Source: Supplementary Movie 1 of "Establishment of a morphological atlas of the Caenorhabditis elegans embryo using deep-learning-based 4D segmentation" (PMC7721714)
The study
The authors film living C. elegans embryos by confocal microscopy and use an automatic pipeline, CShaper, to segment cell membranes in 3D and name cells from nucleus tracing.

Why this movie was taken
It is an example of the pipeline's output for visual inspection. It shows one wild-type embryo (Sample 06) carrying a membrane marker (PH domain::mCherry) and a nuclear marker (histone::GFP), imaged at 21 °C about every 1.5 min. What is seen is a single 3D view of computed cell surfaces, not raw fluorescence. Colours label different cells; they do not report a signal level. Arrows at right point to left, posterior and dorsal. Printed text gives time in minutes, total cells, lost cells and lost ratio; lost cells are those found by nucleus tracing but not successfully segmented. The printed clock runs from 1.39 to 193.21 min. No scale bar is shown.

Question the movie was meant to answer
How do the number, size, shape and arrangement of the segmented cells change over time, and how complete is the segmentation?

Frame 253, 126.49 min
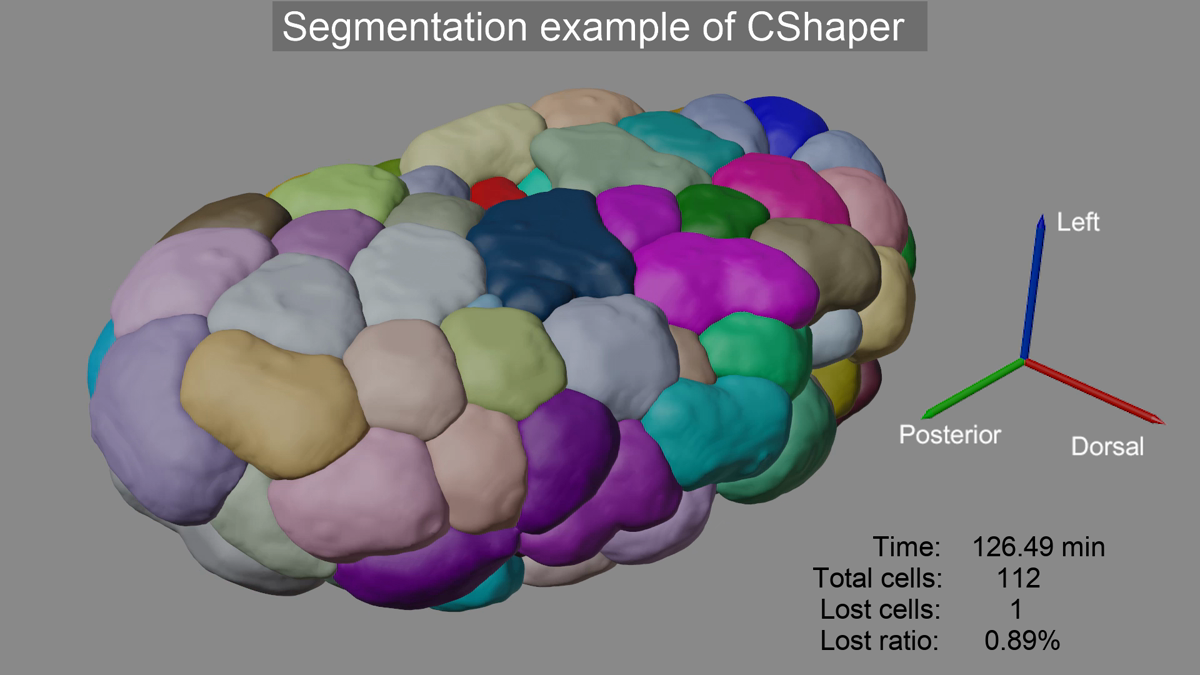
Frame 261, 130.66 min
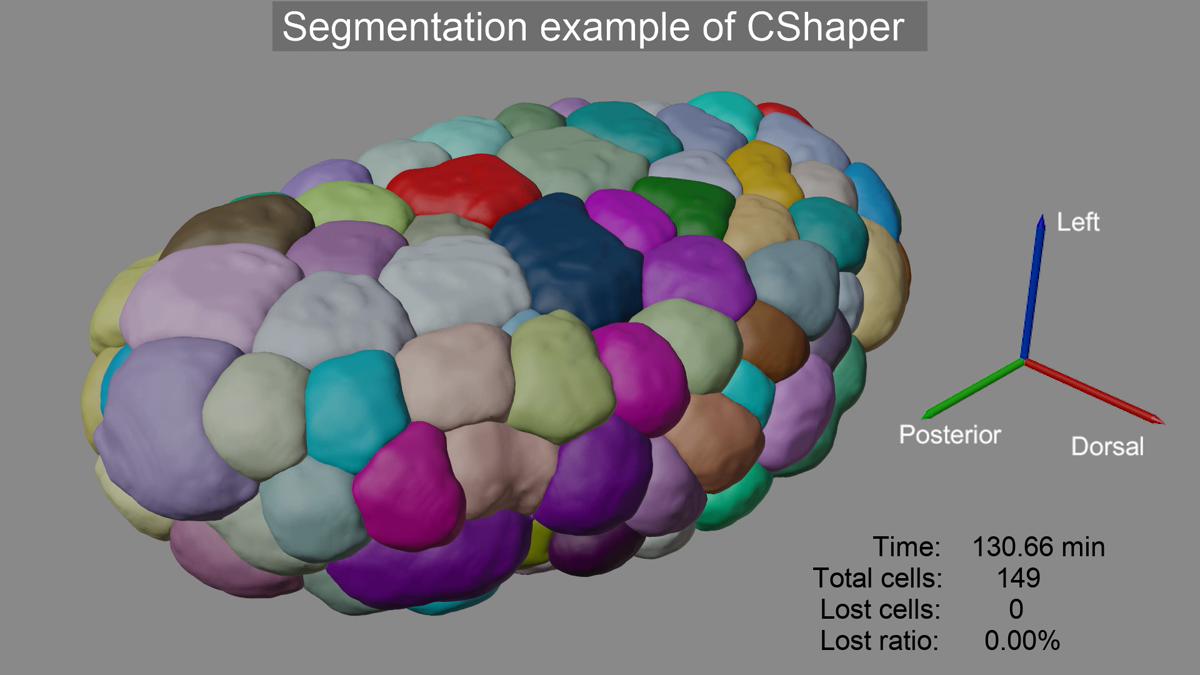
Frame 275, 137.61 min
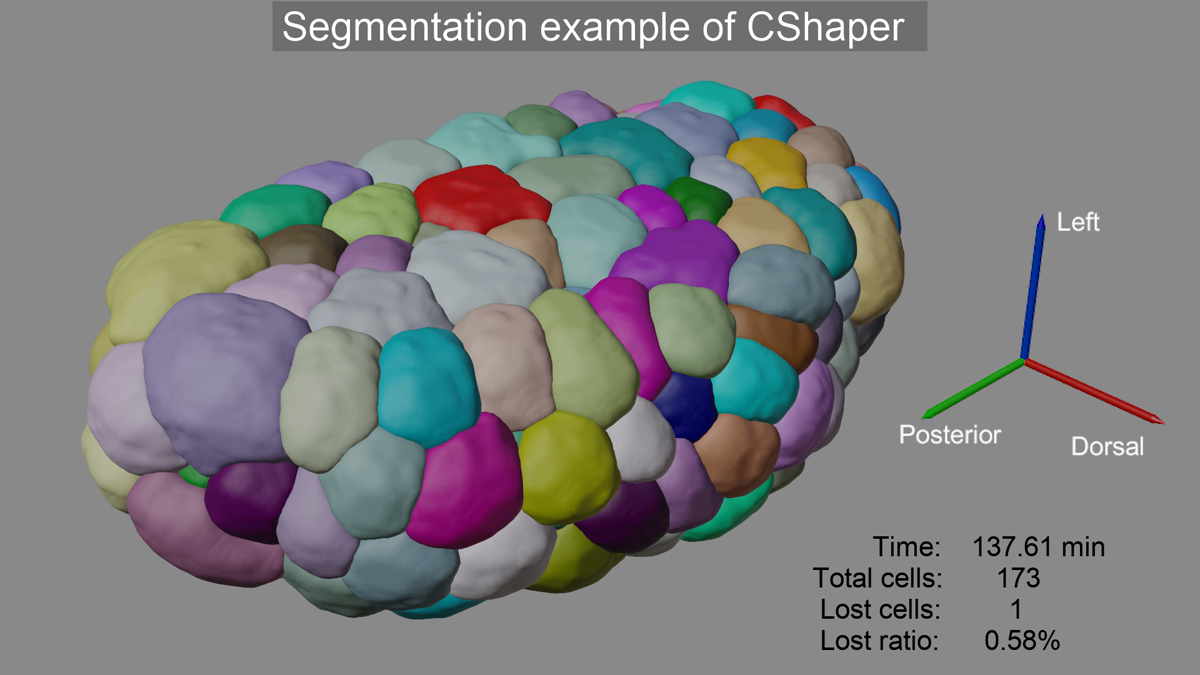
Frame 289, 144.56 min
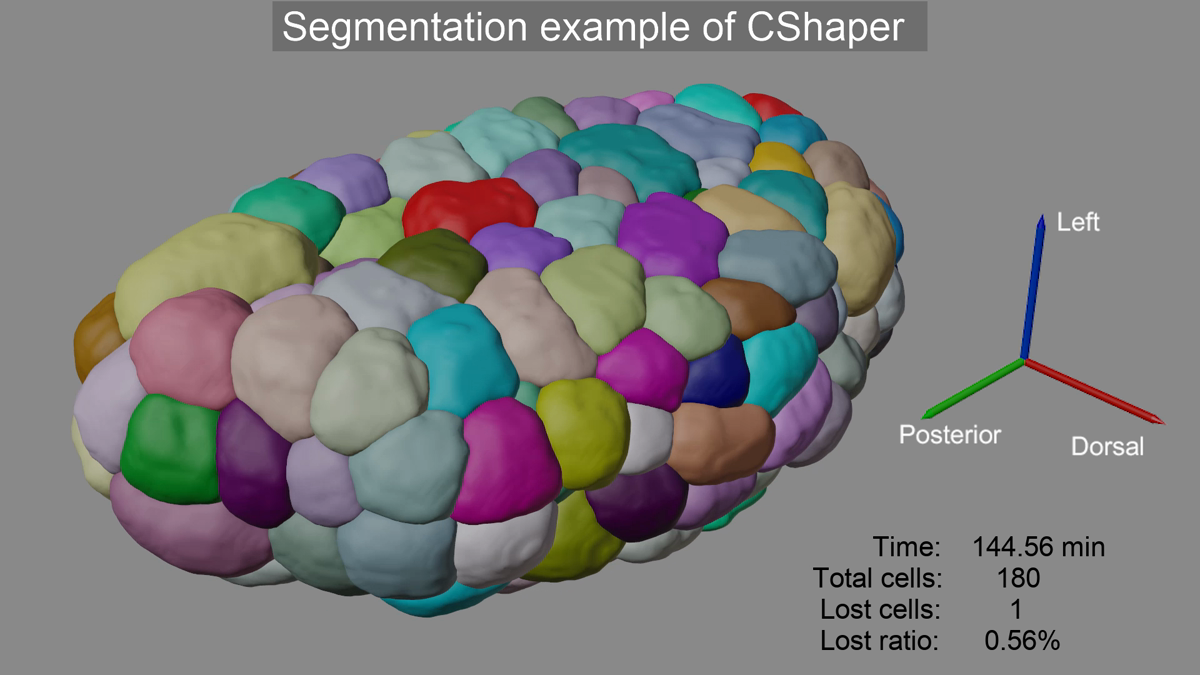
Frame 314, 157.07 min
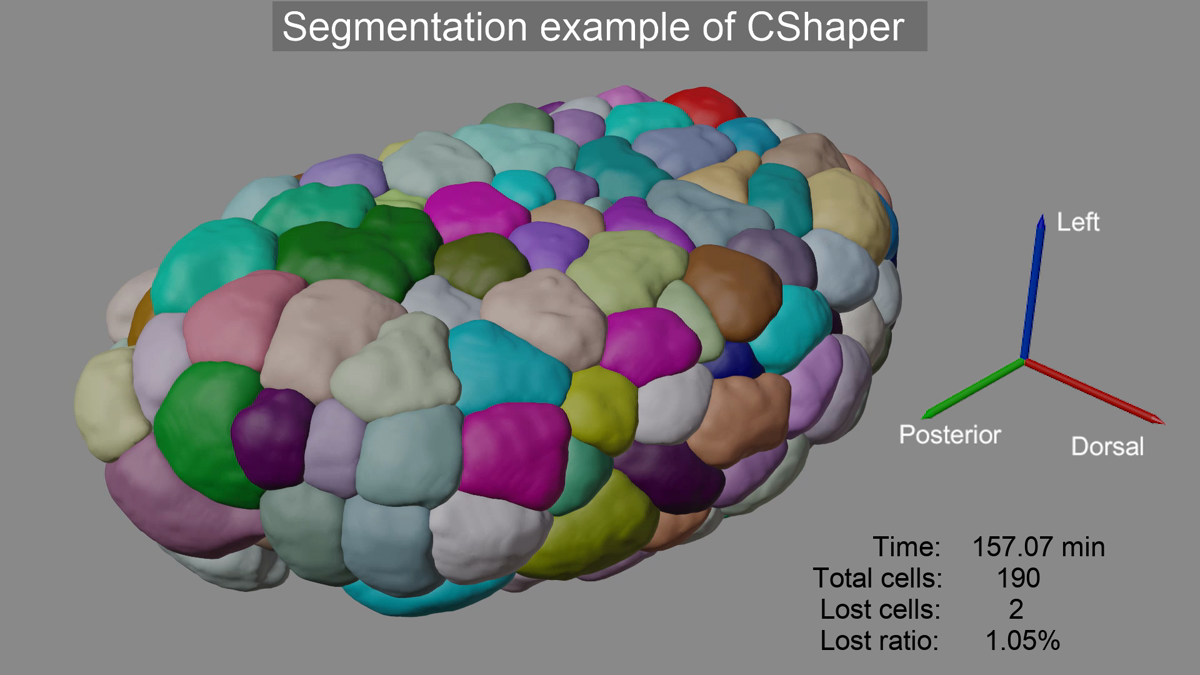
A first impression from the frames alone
The posterior-dorsal cell block slides anteriorly past a nearly stationary left-flank row. Seen: between about 131 and 149 min, at least three neighbouring dorsal cells keep their identities and move mainly toward the anterior, each by roughly one to two cell diameters. A large left-flank cell stays almost in place. A dorsal cell just anterior to the block moves less, so the dorsal row also shortens along the anterior-posterior axis. New cells come into view from the posterior pole behind the block. Inference: this is tissue-scale shear between adjacent rows rather than whole-embryo rolling. It could explain the neighbour exchange near 140 min, which the notes treated as a local event. Possible drivers are cells flowing up from the posterior pole as ventral cells internalise, pressure from posterior divisions, or active crawling. It mostly stops after about 149 min.

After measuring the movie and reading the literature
Rear-left cells slide forward during worm gastrulation
In one worm embryo, six of seven tracked surface cells at the rear left moved forward over about 13 minutes, five of them by roughly one cell width, while ten tracked cells on the flank and further ahead hardly moved forward; the slide ended as nearby surface cells disappeared from view, but what drives it was not tested.

First, the limits. This is one embryo seen from one side as computed surfaces. Other embryos, the right side and any perturbation could not be tested, and one test I could run went against the simplest cause.

During gastrulation in C. elegans, cells destined for internal tissues leave the surface while neighbours cover them. The first reader saw posterior cells slide forward past a nearly fixed flank.

That motion is real. Between 130.7 and about 143 min, 6 of 7 tracked posterior cells moved 69-130 px anteriorly; 0 of 10 flank or anterior cells moved more than 11 px. Five of the six travelled 0.7 to 1.3 cell diameters in the image. The outline shifts by at most about 10 px, and the best rigid motion removes only a quarter of the RMS displacement (71 to 54 px), so rolling is not the explanation. Residuals in other periods are almost as large, so the pattern of direction, not its size, marks this episode. The row shortens from 302 to 230 px, mainly at its front.

Several details change. The rear of the block is posterior-left-lateral rather than dorsal. Motion starts nearer 117 min and fades by 143-146 min. And cells between the two groups, lilac, brown-olive and mauve, shrink from view while lavender, yellow and grey meet above them. By following divisions, lilac is probably of the D lineage and sage and cyan of posterior ABpl; these names are inferred.

I first took this as closure over ingressing cells. Measuring distances narrows that: lavender, sage and the pole cell approach lilac's last position in the image, but cyan, beige, yellow-green and magenta move away. Timing matches only as a trend, with stepwise correlations from -0.64 to +0.03. The best reading, at about 55%, is inflow of rear cells during ordinary mid-gastrulation, carrying or pushing the row ahead. Crowding after division is a serious rival; crawling is untestable here. Seen: motion, compression, disappearance. Untested: cause.

The source paper's five figures, its supplementary captions and the three supplementary figures showing Sample 06 do not show this stage of movement. Pohl and colleagues describe covering of later internalizing cells and circumferential surface spreading. What remains possibly new is a forward component in one embryo. The traced positions of the 17 embryos would settle whether it repeats.

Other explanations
1. Crowding by division/coplanar spreading alone, about 20%. For: gold divides into sage and cyan at about 127 min, just before the slide; the front of the row compresses; published spreading is division-driven. Against: lavender becomes two-lobed only at frame 286, after sage has moved 104 px by frame 283; cell number is nearly flat after the main division round (173 to 178 cells, 137.6-143.2 min, printed).
2. Active crawling of block cells, about 10%. For: four cells move on past the closing site; neighbours of internalizing cells extend protrusions. Against: no force or protrusion visible in computed surfaces; sage, cyan, beige and magenta reach half-displacement within one time point of each other.
3. Pure pull toward the vanishing cells, about 8%: fits lavender and sage, contradicted by beige and yellow-green.
4. Rolling, drift or camera, about 3%: anterior cells stay still, residual survives.
5. Segmentation, foreshortening or occlusion artefact, about 3%: explains part of lilac's own apparent shift, not five full cells exchanging neighbours.
6. Free shear between two intact rows (first reader): right as kinematics, but cells between the rows vanish and flank cells drift toward the same place (3-4 of 10 approach by more than 15 px on the ellipsoid, 0-1 of 10 in the image).

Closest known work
Nearest: PMC3583717 (Pohl et al. 2012; opened, passages only). Same: after endoderm, mesoderm and other cells internalize in a stereotyped order with neighbours extending over them in rosettes, while the ectoderm spreads by coplanar division, like epiboly. Differs: spread was measured around the circumference; the passages read do not report an anterior-directed slide of posterior-left cells. Left as new: only that axial component, in one embryo.
PMC10016700 (2023; opened, passages): ABplp/ABprp neuroblasts border the posterior ventral cleft; a posterior rosette elongates along AP. Same region/lineage kind; end of gastrulation and ventral.
PMC9098060 (2022; opened, passages): in nob-1/php-3 mutants dorsal cells fail to migrate posteriorly, giving a global rotation seen from the left. Related large-scale flow; mutant and later.
PMC3022094 (Harrell & Goldstein 2011): not available; likely source for D-lineage ingression.

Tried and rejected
Simple closure as the whole explanation: weakened after the distance test (3 of 7 approach, 4 of 7 recede in the image); its probability was cut from my first draft's 75%. Lavender's division as the push: too late. Rigid residual as a unique signature: other windows are similar. First automatic segmentation split saturated cells, so merging was changed and hand-seeded tracks used as a check. Grey-teal merged with neighbours (8k to 23k px) and was dropped; hand-seeded lavender and mauve centroids were biased, so the automatic ones were used; the yellow area track leaked into background and was discarded. Lilac's threshold area is a lower bound on its visible area.

